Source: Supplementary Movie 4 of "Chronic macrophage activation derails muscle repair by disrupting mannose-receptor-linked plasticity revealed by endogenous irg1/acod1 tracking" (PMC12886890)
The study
The authors amputate part of the tail of 2-day-old zebrafish embryos, injuring skeletal muscle, and follow macrophages in living animals. They compare controls with nlrc3l mutants, whose macrophages are chronically activated.

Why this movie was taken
It is the rendered, tracked version of Supplementary Movie 3, from a control (nlrc3l heterozygote) embryo about 24 h after amputation. Green is irg1-KI:GFP, a knock-in reporter of the activation gene irg1, used here to show macrophages; red is lyz:mCherry, marking neutrophils. Left: fluorescence with the surfaces of selected macrophages outlined. Right: the same surfaces and tracks alone. Surface colour is the authors' grouping: white, subtype 1; blue, subtype 2; red, subtype 3. Track lines are coloured by time (blue to red on the bar), so red in a track or surface is not a neutrophil. Confocal stacks, 40x objective, one every 2 min; the printed clock runs from 0:00:00 to 1:00:00 (1 h). Scale bar 50 µm. The cut edge is not labelled.

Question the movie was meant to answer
How do individual macrophages in the injured tail move and change shape over an hour, and do the three colour groups differ?

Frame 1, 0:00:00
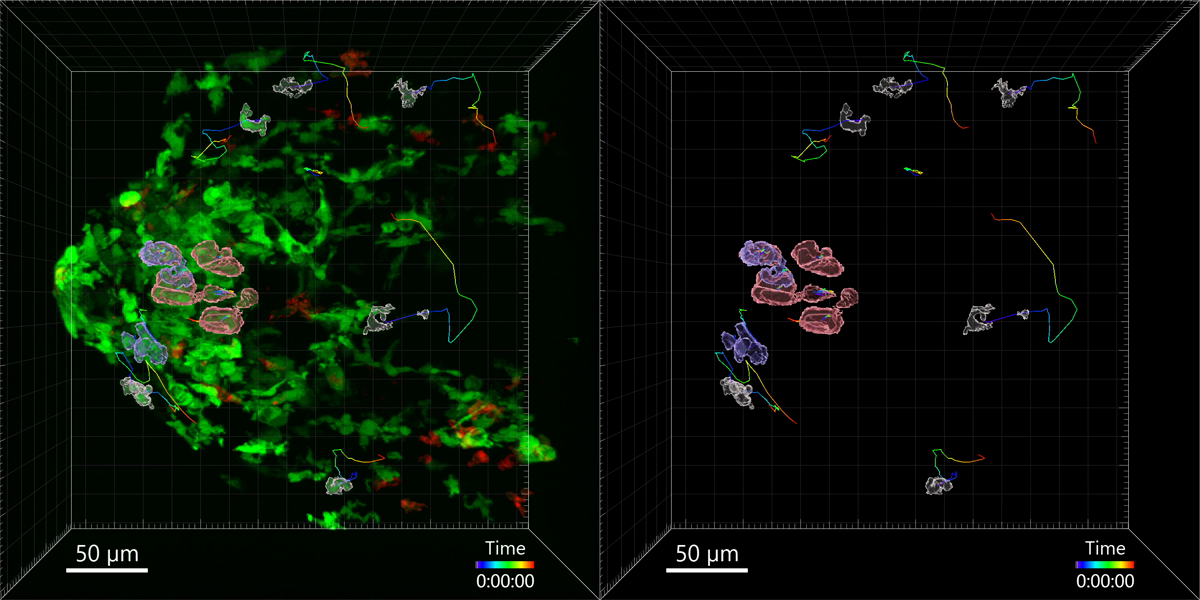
Macrophages have massed in a tail whose skeletal muscle was cut about a day ago. In zebrafish wounds generally, neutrophils arrive early and many then leave, while macrophages stay longer, clear debris by phagocytosis and send signals that guide muscle stem cells. That fits this stage: irg1-reporter macrophages pack the rounded end of the tissue, the stump, while lyz:mCherry neutrophils are fewer and scattered, with a looser group farther from it. The irg1 signal also implies that these cells are activated, since the gene's enzyme makes the immune metabolite itaconate.

The macrophages already differ in form. Subtype 3 cells are large and smooth, up to roughly 30 µm long, and line up side by side inside the dense zone with their long axes along the body. The authors describe them as stationary, columnar and muscle-encasing, which fits cells laid against fibres, although muscle is unlabelled here. Subtype 2 cells beside them are more lobed; the authors call this group rounded and phagocytic. Subtype 1 cells are smaller and ragged, mostly at the margins or in sparser tissue, as expected of crawling cells; the authors call them motile and surveying.

The tracks are drawn for the whole hour in advance, so they forecast long, turning paths for subtype 1 and little displacement for most of subtype 3. Because the authors named the groups by behaviour, the coming hour shows how each behaves more than it tests whether the groups exist.

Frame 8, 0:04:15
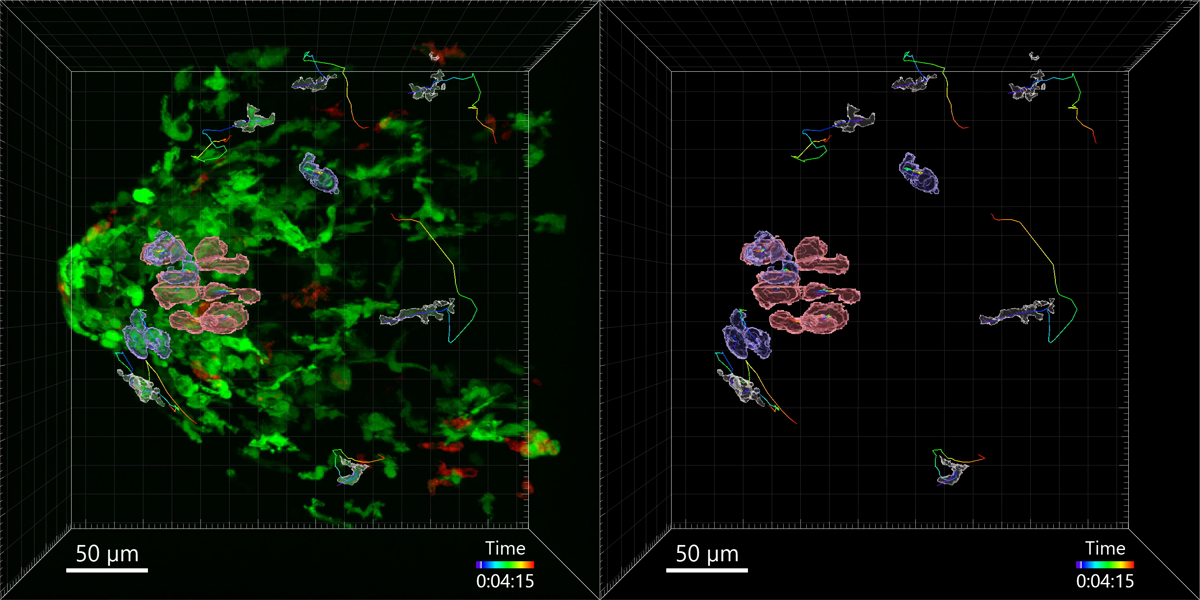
Subtype 1 macrophages are already crawling by changing shape. The clearest one, in the sparse tissue away from the stump, had a compact body with a small separate piece ahead of it. Over two imaging steps the two became one strand about 45 µm long, reaching away from the stump. The piece was probably its leading protrusion, joined by a process too thin to outline. Actin growth probably drives the front while the rear stays anchored, since it has hardly moved. Other subtype 1 cells shift only about 5-15 µm while stretching or bending.

Subtype 3 cells stay in place with smooth edges. Their outlines split, vanish and return while the irg1 signal beneath stays put, so this mostly reflects segmentation of touching cells. Near the stump, a subtype 2 cell remodels its lobes with little travel. Another subtype 2 surface appears on a short track where an irg1-positive cell already lay, so outlining began there without a cell arriving.

One neutrophil, if it is the same cell, covers about 50 µm, outpacing every outlined macrophage. Another neutrophil now lies between two of the subtype 3 columns, where there was no such signal at the start.

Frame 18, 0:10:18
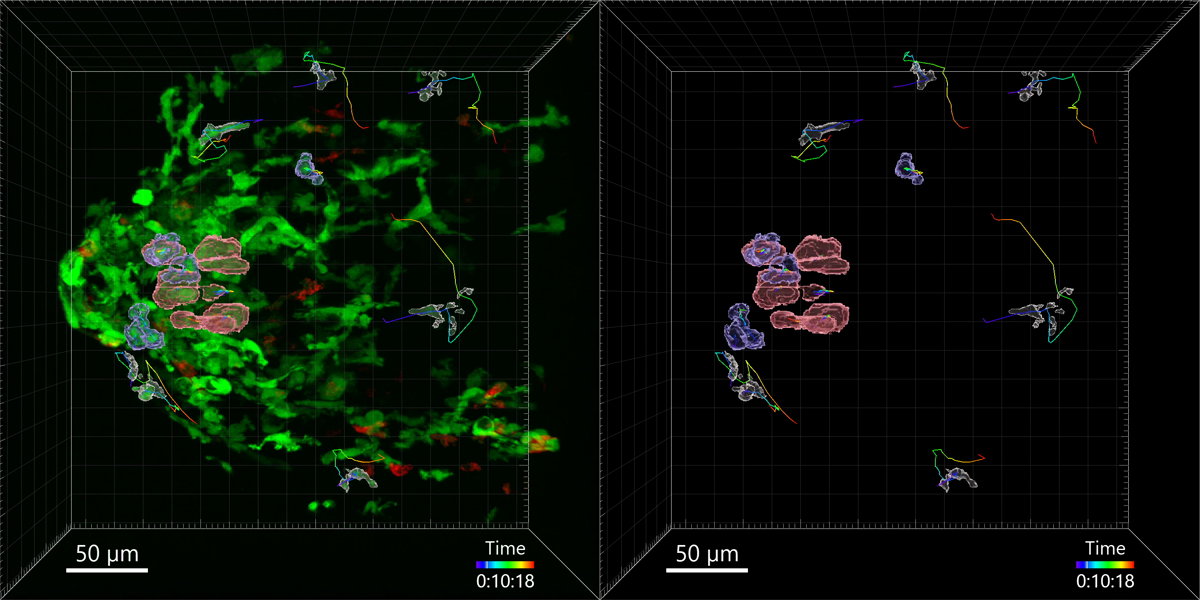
Two subtype 1 macrophages are now moving their whole bodies, and they head in opposite directions. The long one in the sparse tissue is pulling its rear in by about 15-20 µm while its front forks. The earlier anchored rear was therefore temporary: the cell extends, then contracts, probably by actomyosin pulling on the rear as adhesions release. The fork may be two protrusions competing before a turn. The other cell, along the upper flank, branches, narrows into a single spindle and crawls nearly 20 µm toward the stump, so no single direction guides all of subtype 1. At the lower margin, what was outlined as one cell resolves into two with separate tracks, the smaller moving stumpward, so these two macrophages began the hour touching or overlapping.

Subtype 3 cells still hold position and stay smooth. The isolated subtype 2 surface becomes two-lobed, then abruptly smaller, but no lobe is withdrawn: a round, thin-rimmed, dim-centred body about 10-13 µm across stays beside the compact part and simply falls outside the outline. It could be a large phagosome, in keeping with a group the authors call phagocytic, or a second cell.

Neutrophils also differ: one near the field edge, if followed correctly, moves quickly away from the stump and out of view, while one in mid-tissue barely moves.

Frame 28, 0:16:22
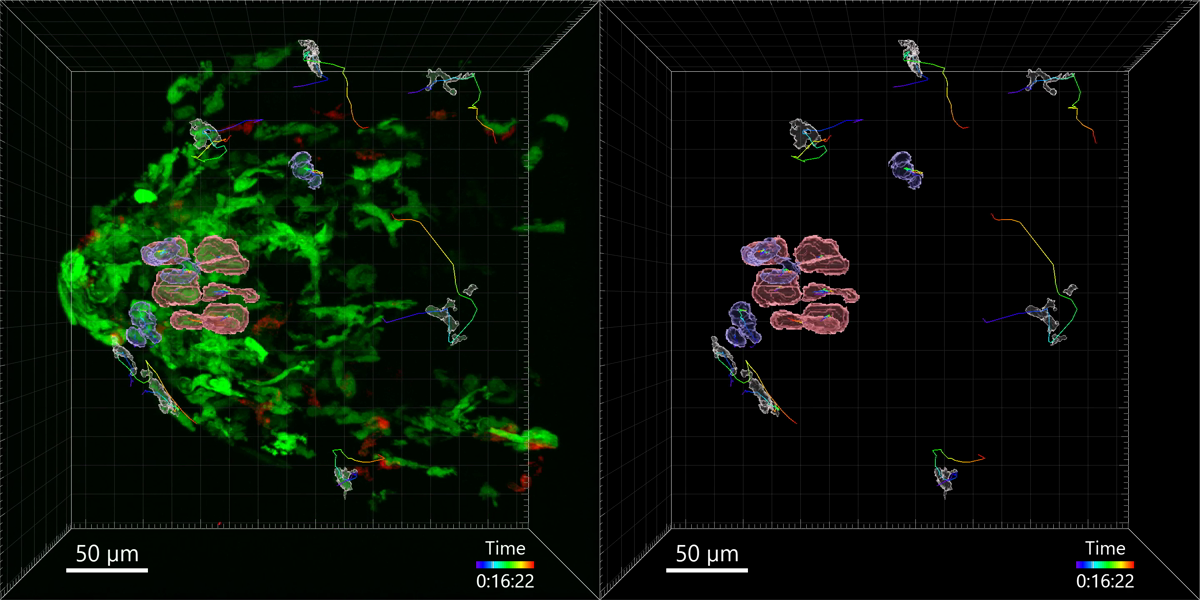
Subtype 1 macrophages are cycling between extension and contraction, each on its own timing. The upper-flank cell ends its crawl by drawing its rear in about 15-20 µm and rounding up, probably before turning. The forked cell in the sparse tissue also hauls its rear forward, gathering into a compact triangle with a detached-looking piece beside it. Meanwhile a cell at the lower margin stretches from a lobed body into a spindle about 35-40 µm long, and another at the upper edge narrows and crawls about 15 µm outward.

Subtype 3 cells do not join in. The outline of one narrow column lengthens from about 20 to 35 µm and gains a swollen tip, yet the irg1-positive body at that tip has been there since the start at nearly constant brightness. The outline has taken in an abutting neighbour, and no protrusion has grown. This fits cells packed end to end along the body axis. Subtype 2 cells mainly reshape their lobes.

The mid-tissue neutrophil that seemed settled was probably pausing: it stretches and shifts about 30 µm, partly toward the stump.

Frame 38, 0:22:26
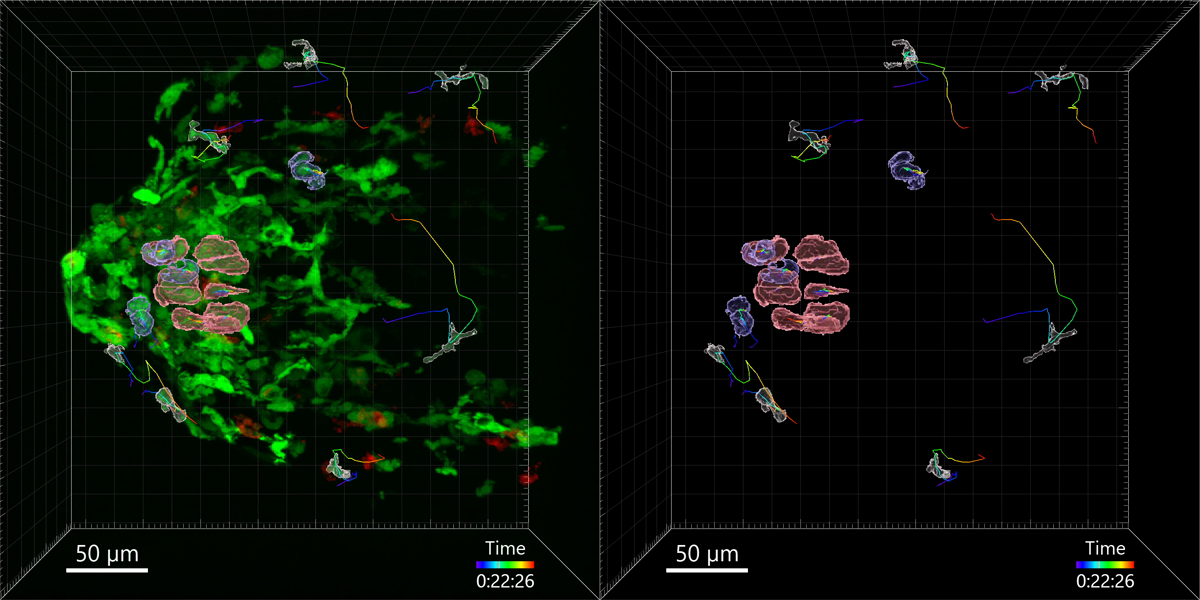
Subtype 1 macrophages are reversing their previous phase: cells that had contracted now extend, while an extended one contracts. The compact cell in the sparse tissue sends a forked process obliquely back toward the lower stump side and again spans about 40 µm. Its drawn path later heads the other way, so this process is probably a probe that will be withdrawn, or a trailing end. The rounded upper-flank cell branches anew, consistent with preparing to turn. Along the lower margin, the spindle shortens to about 26 µm as its stump-side rear advances about 15 µm and its front only slightly, suggesting rear contraction.

The narrow subtype 3 column loses its outlined tip within one or two imaging steps while the irg1 signal there persists, again a neighbour entering and leaving one outline. The stump-side subtype 2 cell becomes a smoother oval. The isolated one keeps its compact part and its thin-rimmed round body in place; its extra outlined lobe coincides with a process reaching it from a brighter macrophage nearby.

The neutrophil that had sat between two subtype 3 columns since about 0:04 starts to move: it shifts nearly 20 µm across the block in one imaging step, along the ends of the columns. Contact cannot be judged from a projection.

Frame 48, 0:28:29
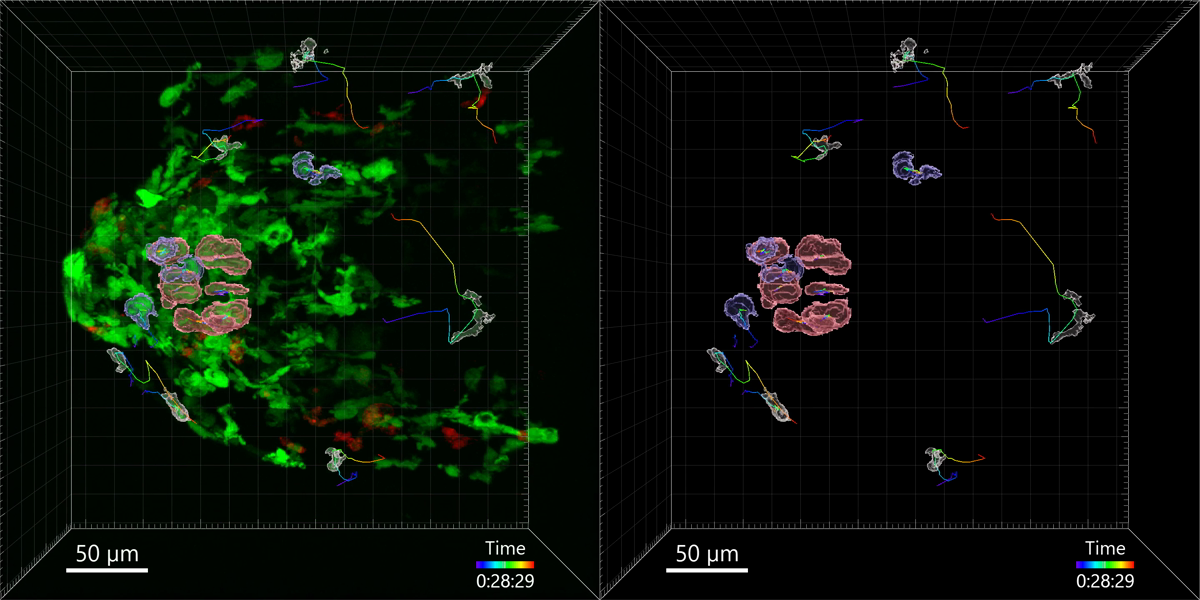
The subtype 1 macrophage in the sparse tissue has turned by swapping ends. Its process toward the lower stump side persists for several minutes while a knob grows at the opposite end. It then retracts about 20 µm as that knob extends nearly as far along the drawn path. This supports a withdrawn probe or trailing end, with the new front probably winning out as contraction releases the old one. The upper-flank cell also reverses: it stretches, folds and draws in its stump-side end, now pointing away from the stump. The upper-edge cell balls up.

Subtype 3 cells still hold position while other cells move between them. A bright, unoutlined macrophage pushes in from the lower edge at about 0:24-0:26 and stays, sending a thin process between columns. The neutrophil runs alongside it and leaves past the lower edge by 0:28, so it crossed the block and was not engulfed. The isolated subtype 2 cell stays put; its new outlined lobe lies toward the bright neighbour, which probably supplies it.

An unoutlined mid-tissue macrophage loses its long arms too, so strong reshaping extends beyond the selected cells. Another, which drew in its arms at about 0:20, now stays ring-shaped around a dark centre 7-8 µm wide, perhaps a large vacuole or unlabelled cargo.

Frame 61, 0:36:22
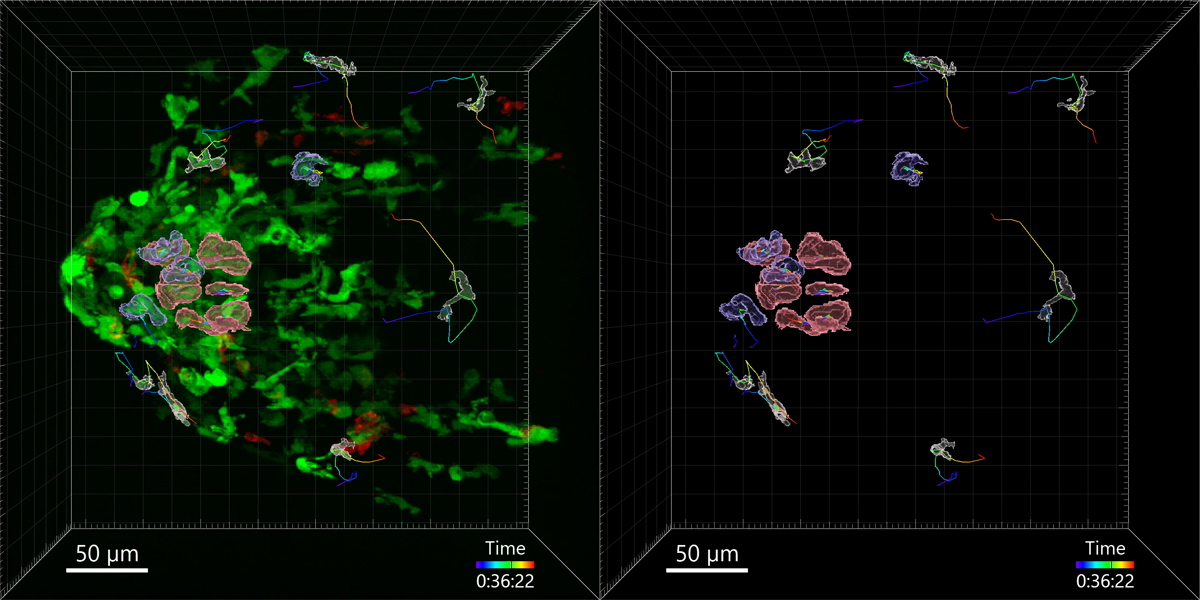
Subtype 1 macrophages now turn reshaping into travel, each on its own route. The sparse-tissue cell confirms its end swap: its new front advances and its rear follows, each by roughly 10 µm, leaving a body with a trailing tail. The upper-right cell loses its side branches and aligns with its turned path, while the balled upper-edge cell stretches to about 30 µm. The upper-flank cell shifts about 10-15 µm stumpward, so its reversal in the last note was only temporary.

Along the lower margin, one cell crawls about 20 µm away from the stump as its neighbour sends a process back stumpward, reaching nearly 40 µm. They draw close again, as at the start of the hour.

Subtype 3 cells stay put around the bright macrophage lodged among them. Clustered subtype 2 cells spread lobes without travelling. The isolated one loses its outlined lobe although its thin-rimmed round body is still there.

Beside the lowest subtype 1 cell, neutrophils converge over several minutes and by 0:34 form one tight cluster about 25 µm long around an irg1-positive macrophage, already stretching out by 0:36. This resembles the swarming described in damaged zebrafish tissue [PMC8298094], though its trigger is not visible. A bright, compact macrophage near the stump, present from the start, is at its roundest, about 11 by 9 µm, but has only changed from oval to round in place.

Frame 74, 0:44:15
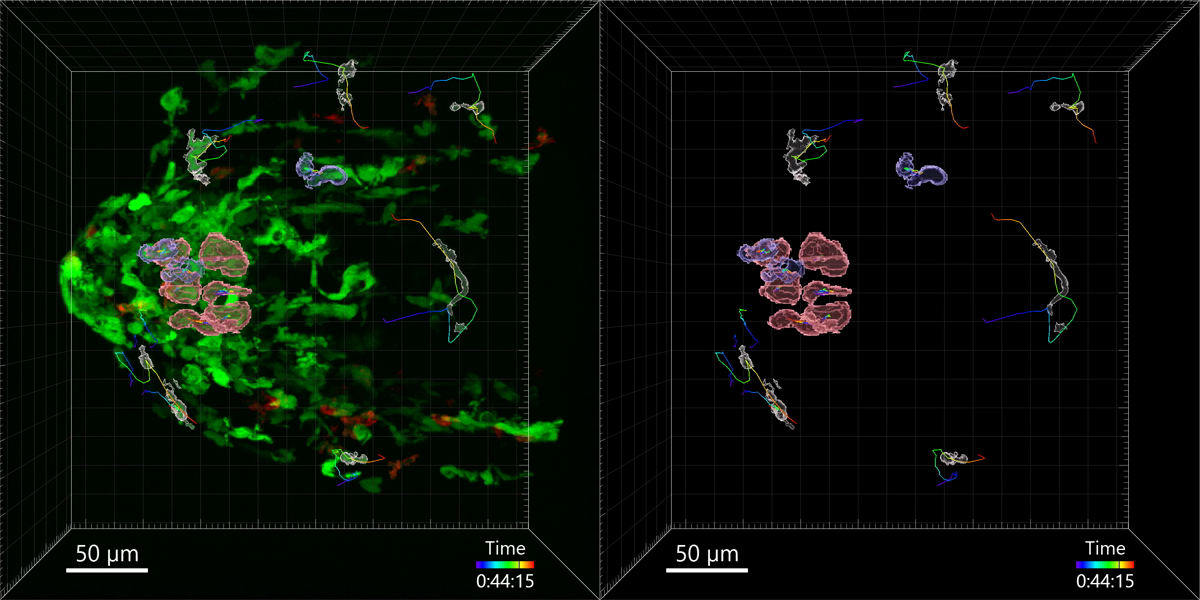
Subtype 1 macrophages are changing direction by contracting and then building a new front. The upper-edge cell shows the sequence: it draws its long body into a compact mass, then sends a strand about 30 µm long inward, nearly at right angles to its old axis. The sparse-tissue cell keeps its new polarity, its front advancing roughly 20 µm. A second, unoutlined macrophage with long arms has come up from the stump side and crosses its tail, so the small outlined piece behind it may belong to either cell. The lower-margin cells draw apart as one shifts about 13 µm stumpward.

Subtype 3 cells hold position while the bright macrophage remains wedged between two of them, now without its thin process and partly covered by bridging outlines; these need not mean fusion. It has been there for about 20 minutes, so it is lodged rather than merely passing. The isolated subtype 2 outline regains a lobe, but this covers the thin-rimmed body and part of the neighbour beside it. The stump-side subtype 2 outline ends, but irg1 signal persists there, so this is probably lost tracking, not death.

The compact bright macrophage near the stump becomes oblong again without dividing or travelling. The neutrophil cluster had broken up by 0:38, within one or two imaging steps of its peak.

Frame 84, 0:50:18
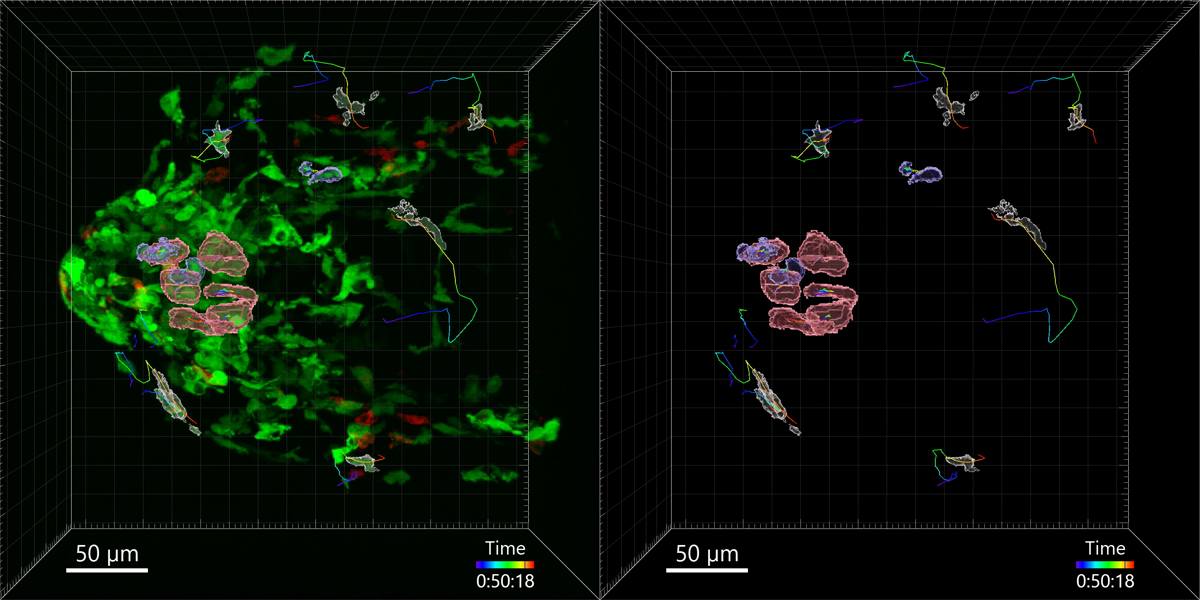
Subtype 1 macrophages complete several extension and contraction cycles, and the rear now catches up with the front. The sparse-tissue cell travels farthest: its front advances about 30 µm and its rear about 50 µm, so a stretched strand becomes a shorter body with a ruffled tip near the bend in its path. Its outline is missing for one imaging step, but its irg1 signal stays visible and its rear keeps advancing, by nearly 20 µm per two-minute step, so this is steady crawling and not a jump. The second macrophage elongates along much the same line behind it, and by 0:50 the two lie nearly end to end, perhaps following a shared path or guidance cue. The upper-edge cell follows its inward strand, drawing in its rear about 15 µm and spreading broad lobes. The upper-flank cell abruptly retracts its stumpward process and shifts about 15 µm away from the stump.

The lower-margin pair reconverges into one outline, over 50 µm long at first and about 40 µm by 0:50. Contact is therefore likely, but fusion is not shown.

Subtype 3 cells stay put, and the bright macrophage is still between two of them, shifting toward their lower edge. The isolated subtype 2 outline shrinks without travel.

The compact bright macrophage near the stump has rounded again, still in place.

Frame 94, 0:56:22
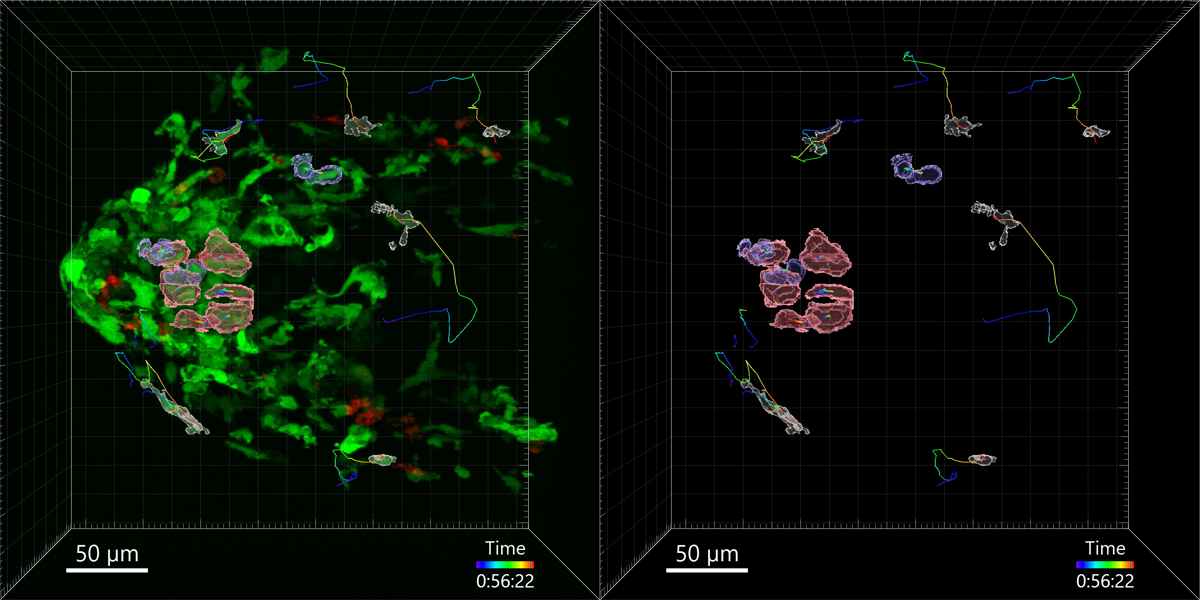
Subtype 1 macrophages keep migrating by letting their rears catch up and then testing new directions. In the sparse-tissue cell, the rear draws in about 20 µm within one imaging step while the front gains only about 10 µm; a side process roughly 15 µm long then appears, making the body Y-shaped. That process points back toward the second macrophage following it, so it may be a contact arm or trailing fibre as readily as a competing front. The upper-edge cell crawls about 15 µm, passing over or under a neutrophil that has stayed in place, and continues; the upper-right cell moves as far. The lowest cell loses its branches, narrows, then shortens while advancing about 13 µm away from the stump. The upper-flank cell stretches away from the stump with little net travel. The lower-margin pair still shares one outline, now over 50 µm long.

Subtype 3 cells hold position. The bright macrophage has moved out beneath them after more than 20 minutes inside, and they stayed where they were. The isolated subtype 2 cell again stays put; its longer outlined lobe overlies a neighbour.

The ring-shaped macrophage keeps its dark centre while its edges change, favouring a lasting vacuole or cargo. The compact bright macrophage near the stump remains round. Beside the lowest subtype 1 cell, neutrophils gather again, in a looser, smaller group than at 0:34, next to a macrophage with dark, vacuole-like holes.

